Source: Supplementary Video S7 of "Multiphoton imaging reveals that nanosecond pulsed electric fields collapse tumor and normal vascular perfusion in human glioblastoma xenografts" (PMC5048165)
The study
The authors grow quail embryos in shell-less culture and use intravital multiphoton microscopy of the chorioallantoic membrane (CAM), with or without grafted human glioblastoma tumours, to test what a single 10 ns high-voltage electric pulse does to blood vessels.

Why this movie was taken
It is one example (case 4) of the CAM's own vessels, with capillaries and larger vessels in view and no tumour graft described. Red is Rhodamine B-dextran (70 kDa) injected into the circulation; it shows where the dye is. There is one panel, a 3D rendering over time inside a gridded box, of a field of 500 x 500 x 500 µm. A single 10 ns pulse was given at t = 6 min through two electrodes placed on either side of the region. The methods give stacks with 2 µm steps, nominally every 5 min; the printed clock runs from 0 to about 25 min 47 s. Scale bar 100 µm.

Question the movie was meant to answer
Does a single 10 ns pulse change the dye signal in the capillaries and larger vessels of the CAM or in the tissue around them, and if so, when and where?

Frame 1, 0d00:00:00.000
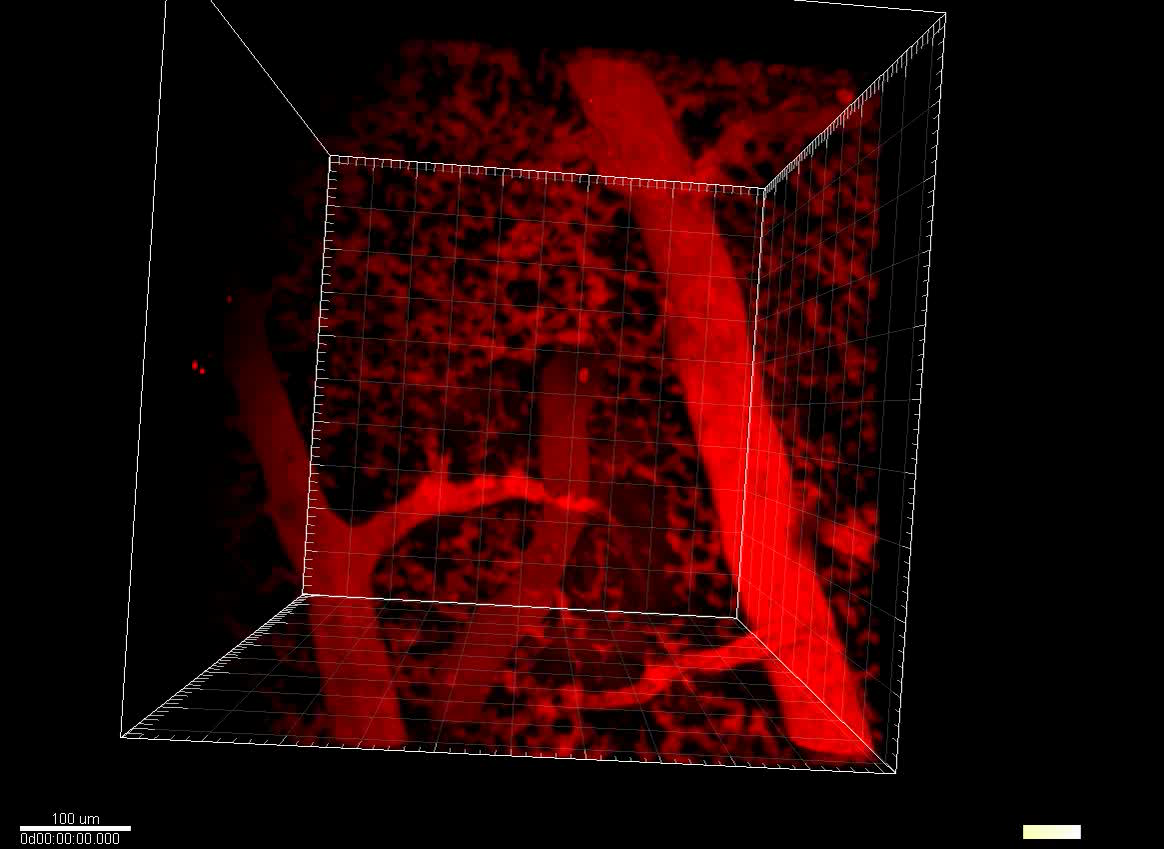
The chorioallantoic membrane is the quail embryo's breathing organ. Just under its surface lies a dense sheet of capillaries where blood exchanges gas, supplied and drained by larger arteries and veins in the stroma below. The embryo's heart drives the flow, endothelial cells hold the plasma in, and smooth muscle around the arterioles sets their calibre. Rhodamine B-dextran of 70 kDa, about the size of albumin, should cross intact endothelium only slowly, so its signal maps perfused lumen. Dye outside vessels would suggest a leaky wall, while loss from a lumen could mean constriction, a blockage or failed filling.

Six minutes before the nominal pulse time, the bed is filled and little dye lies outside it. The capillaries form a fine mesh around dark, dye-free islands of tissue. A wide trunk, roughly 60 to 70 µm across, is evenly filled and sharply edged, and a side branch joins it to the mesh. A second, dimmer trunk has a similar, arched branch, and fainter vessels beyond lie deeper, where less light returns. Arteries and veins cannot be told apart here, so a branch could be feeding the mesh or draining it, and flow cannot be seen directly. The 10 ns pulse will test whether these vessels keep both their calibre and their barrier.

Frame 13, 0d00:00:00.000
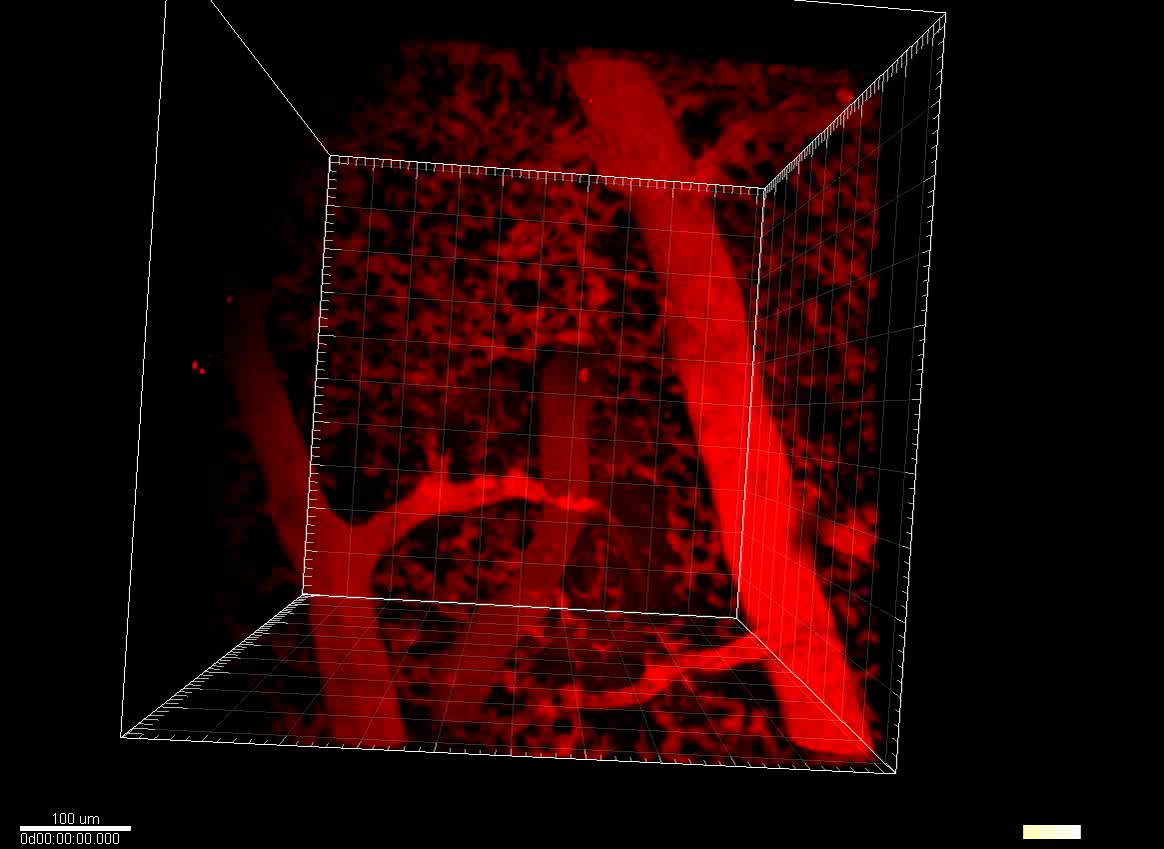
The vessels have not had time to do anything: the clock still reads zero, so this is the same pre-pulse volume, and the matching capillary mesh, trunks and branches are not evidence of stability. One time point shows sharp lumen edges and little dye in the islands between capillaries, but whether the endothelium is holding the dye can only be judged from a later stack, ideally one still before the pulse.

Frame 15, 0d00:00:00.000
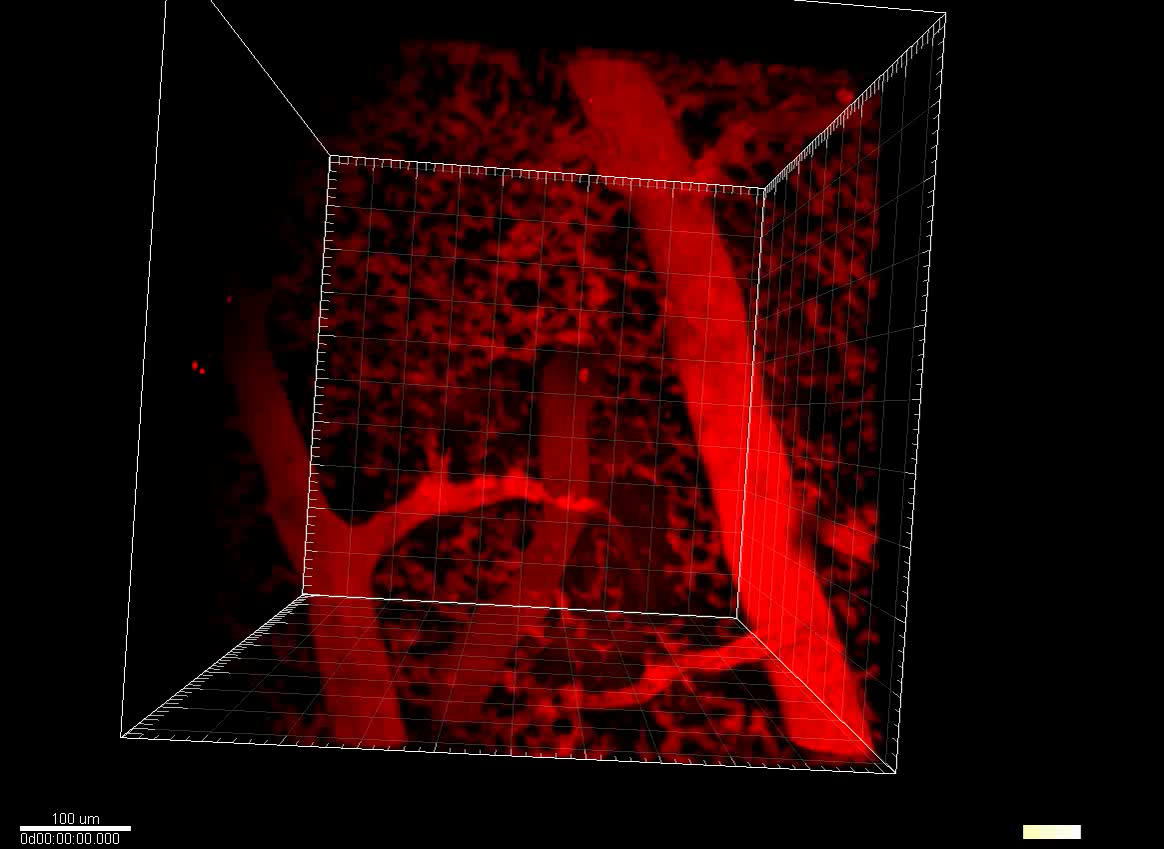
The membrane's vessels show no biological change, because the clock still reads zero and this is the same pre-pulse volume. The capillary mesh, both trunks and their side branches match, so they add nothing about flow, vessel tone or how well the endothelium holds the dextran.

Which trunk is an artery matters for what follows. In mouse skin given longer electroporation pulses, arterioles constricted by about 70% and venules by about 30%, consistent with the thicker muscle coat of arterioles [PMC3464392]. A vein here might also lose dye simply because less blood reaches it.

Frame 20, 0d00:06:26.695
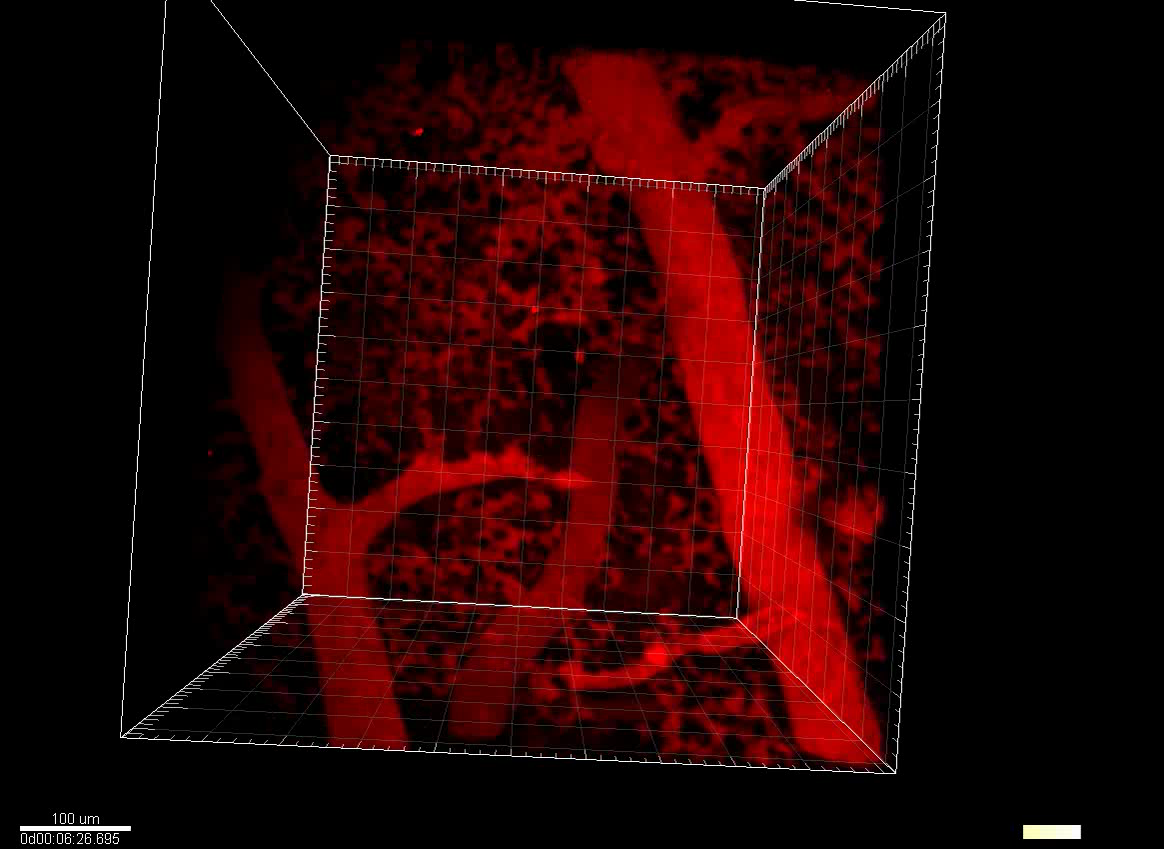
The membrane's vessels have kept their calibre and still hold dextran in the stack stamped 6 min 27 s, close to the nominal pulse time, though a stack takes time to collect, so its exact timing relative to the pulse is uncertain. Both trunks are as wide as before to within a few per cent, both side branches are nearly so, and the islands between capillaries remain dark, so there is no widespread leak, narrowing or shutdown yet. The brightly filled vessels have dimmed, including the lower wide trunk by nearly a fifth and the side branches by more in places. Dimming without narrowing points to less dye per volume of plasma, or a change in depth or signal, rather than constriction.

The tissue has moved. The arched branch has slid sideways by most of its own width, and its far end now tapers out where it meets the deeper vessel, so the taper is weak evidence of narrowing. The deeper vessel has also shifted relative to the trunks and changed outline, and a faint limb beside it is no longer visible. The soft membrane probably moved, perhaps with the embryo or the pulse. Without a second clearly pre-pulse stack, normal variation remains unknown.

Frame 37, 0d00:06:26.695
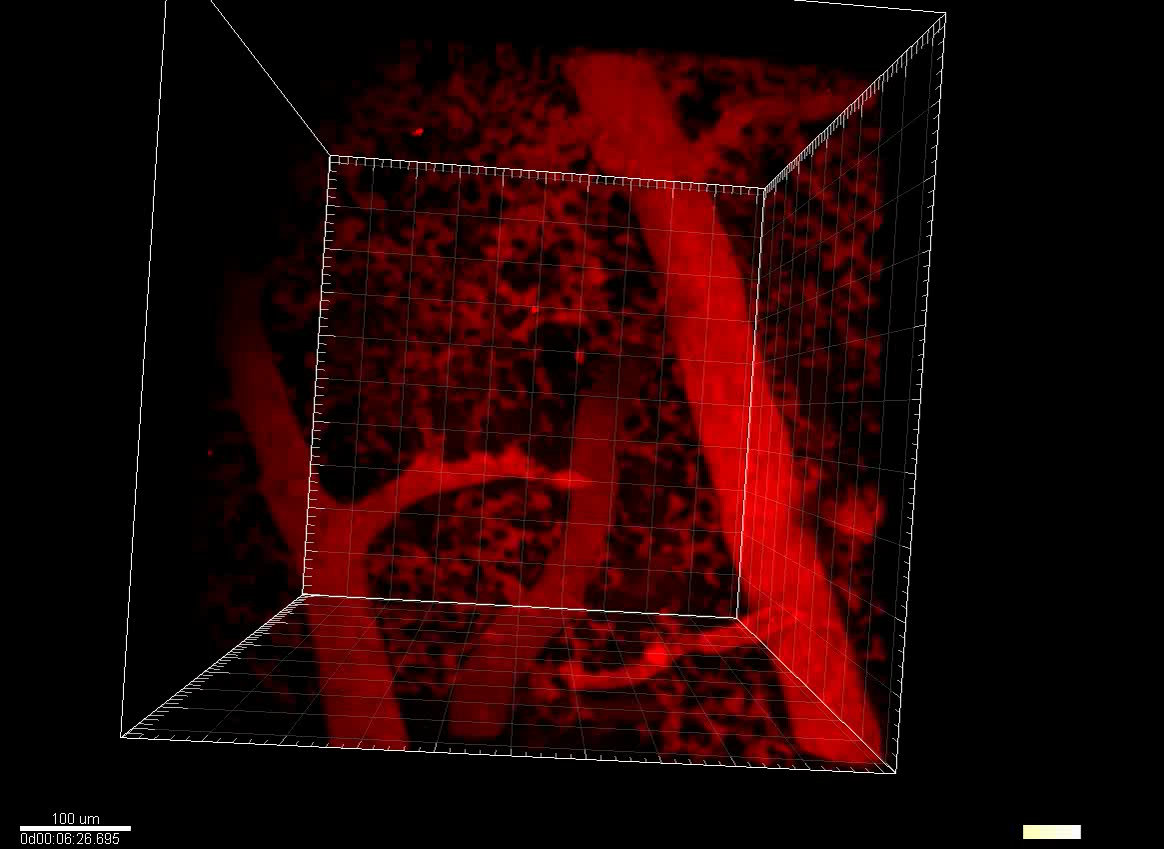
The vessels have had no further time to respond: the clock still reads 6 min 27 s and this is the same volume, so the identical trunks, capillary mesh and tapered branch do not show that the bed stayed stable after the pulse.

A stack is built up plane by plane, so whether every depth here was recorded after the pulse is unknown. In two of the study's other pulsed membranes, the main trunk is already about a third to nearly a half narrower in the stack stamped about 6 min. Here it is not, so either this bed responds later or this stack was collected mostly before its response began. The dark islands between capillaries therefore argue at most against an immediate, massive leak. If the endothelium or vessel tone was affected, the next stack is the first that should clearly show it, as dye in the islands or as thinner, emptier capillaries and branches.

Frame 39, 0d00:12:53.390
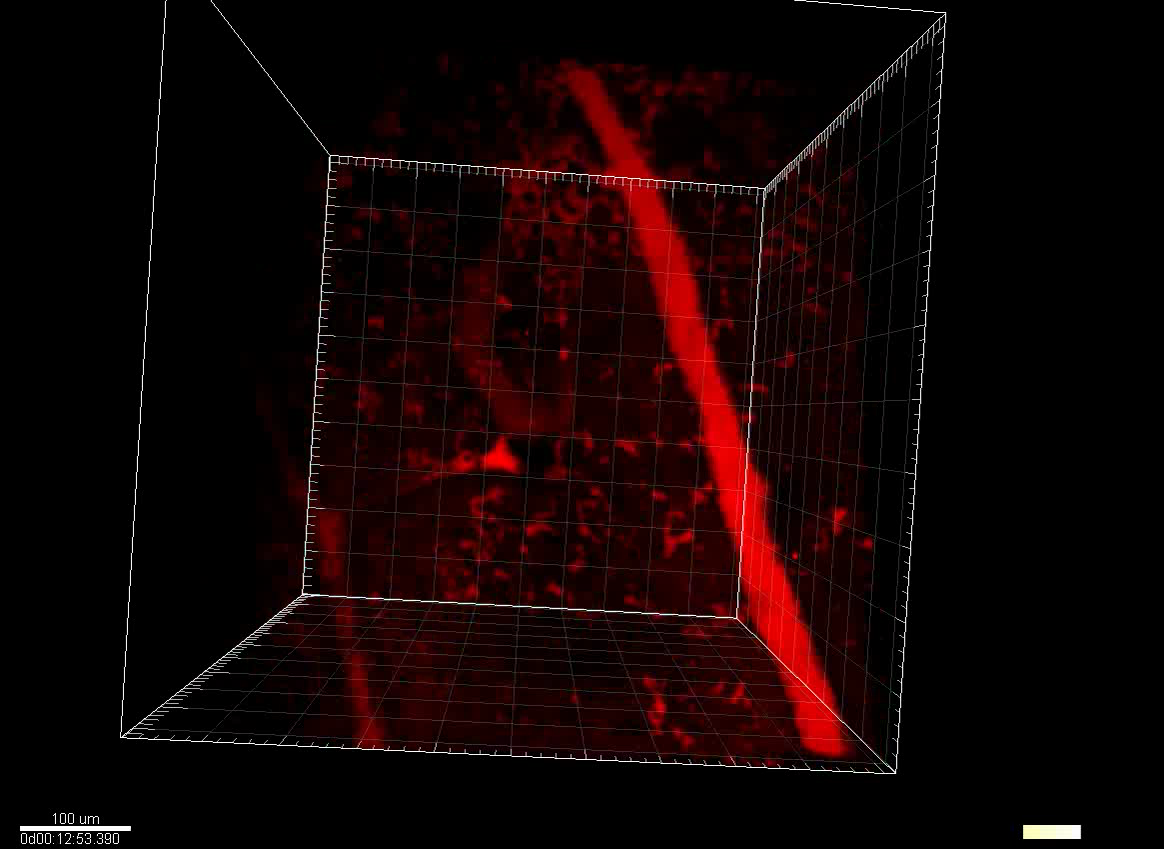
The membrane's vessels have lost most of their dye-filled lumen within about seven minutes of the nominal pulse, so its blood supply has probably largely shut down. The wide trunk has narrowed to about half its calibre along its middle and lower course, and to about a third farther up, but remains brightly filled, so neither bleaching nor general dye loss explains the change. Its filled column has retreated mainly from the outer side. The other trunk is a thin, faint strand about a third of its former width, and the side branches are gone apart from a bright remnant of the arched one.

The capillary mesh has broken into isolated, dye-holding fragments. In mouse skin, capillaries do not constrict after electroporation pulses, whereas larger vessels do, rapidly and profoundly [PMC4368817]. These capillaries therefore probably emptied because inflow fell, trapping plasma in pockets, although endothelial swelling could also block them. In the larger vessels, the pulse probably permeabilised or depolarised smooth muscle, letting in calcium and driving contraction. A vein could also collapse passively, and packed blood cells would exclude dye from part of a lumen.

A faint haze now fills some formerly dark tissue, possibly leaked dextran, but many islands are no brighter than at the start. A faint curved strand lies beyond the arched branch; it may be the deeper vessel, dimmed and displaced, but the match is uncertain.

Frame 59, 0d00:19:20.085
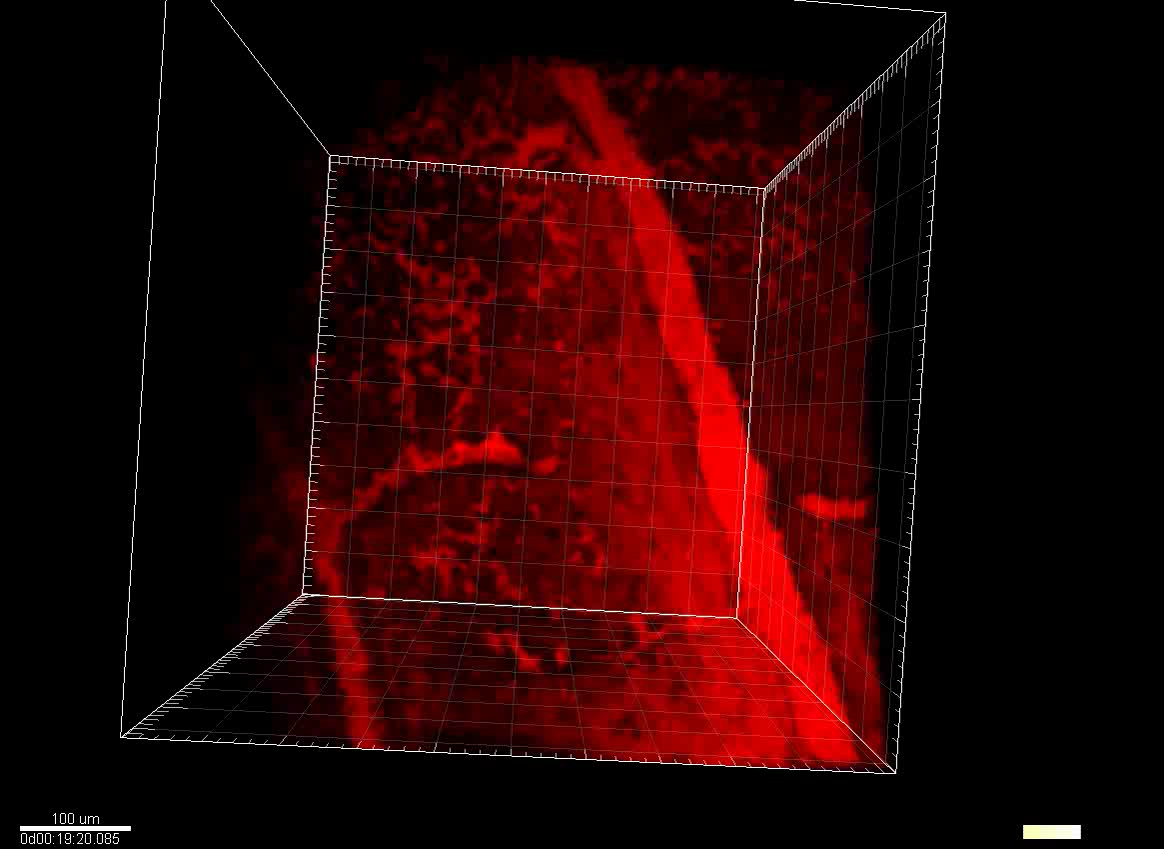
The membrane's vessels are partly refilling with dye, and the barrier has leaked substantially. Dextran floods the tissue beside the wide trunk's inner flank, brightest a short way off the lumen, very roughly 20 to 70 µm, and fading over the next hundred micrometres or so, a gradient that a general brightness change would not produce. Along much of the trunk a slightly dye-poorer sleeve separates the lumen from this haze. The source could be the trunk, with its wall or sheath holding less dye, or small vessels beside it. Returning pressure is probably pushing plasma through endothelium whose membranes or junctions the pulse damaged. The outer flank has brightened too, but much less. The faint haze in the previous stack now looks more plausibly like an early leak.

The trunk has widened only modestly and stays well below its starting calibre. The arched branch has refilled and rejoins the brighter second trunk, itself still under half its original width, while a short vessel segment reappears across the wide trunk. Capillary fragments have reconnected into a patchy mesh, so the dye loss was at least partly reversible, fitting smooth muscle relaxing and inflow resuming better than permanent blockage. In mouse skin, pulsed vessels likewise begin to regain calibre about ten minutes after electroporation [PMC3608732]. Flow itself is not visible, and refilling could also be passive. The deeper vessel can no longer be followed, perhaps because haze masks it.

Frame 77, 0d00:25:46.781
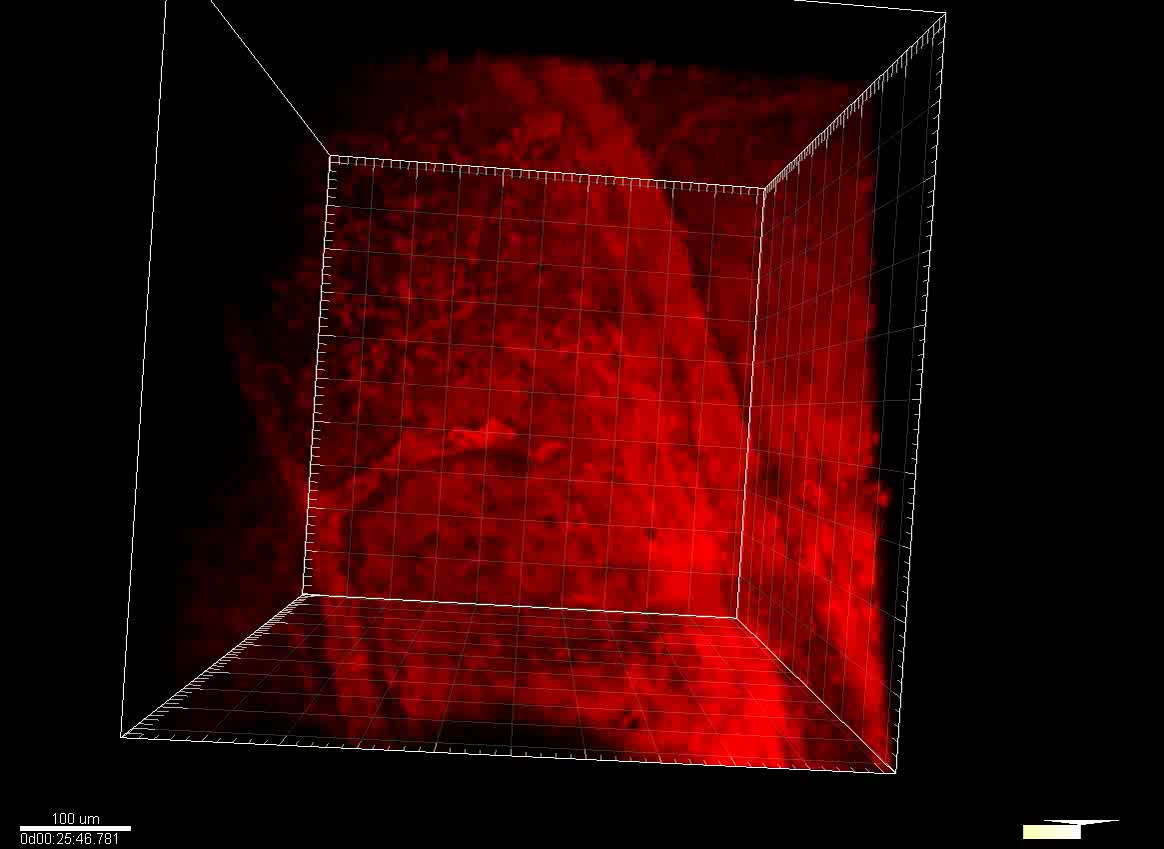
The membrane's vessels have now let dextran out across most of the field. The dye fills the tissue between the vessels and on both sides of the wide trunk, with the strongest pools along the trunk's lower course. If 70 kDa dextran diffuses here at about the 30 µm²/s assumed for skin [PMC4368817], it could travel 100 to 150 µm in six minutes, so spread from the trunk fits, but the haze's reach suggests that capillaries and smaller vessels probably leaked too. Dextran in tissue is a running total, so it shows that walls have leaked, not that they are still open. Small dark spots within it are probably cells or islands excluding dye.

The wide trunk has lost its bright, sharp lumen. Its middle course persists as a dimmer band of about the same narrow width as before, while its lower course is now darker than the tissue on either side. Dye in overlying tissue could veil the vessel in this rendering, but the lumen has probably also lost dye through leakage, collapse, or packing with blood cells without fresh plasma; tissue shift may contribute. Beside the middle course, a dye-poor strip occupies the outer part of the space that the lumen filled at the start, as a thickened, contracted wall that excludes dextran would, though a cell-packed part of the lumen would look similar. The arched branch persists but fades into its surroundings, and the short segment across the trunk is no longer distinct. Some refilling occurred, but lasting flow is unproven.

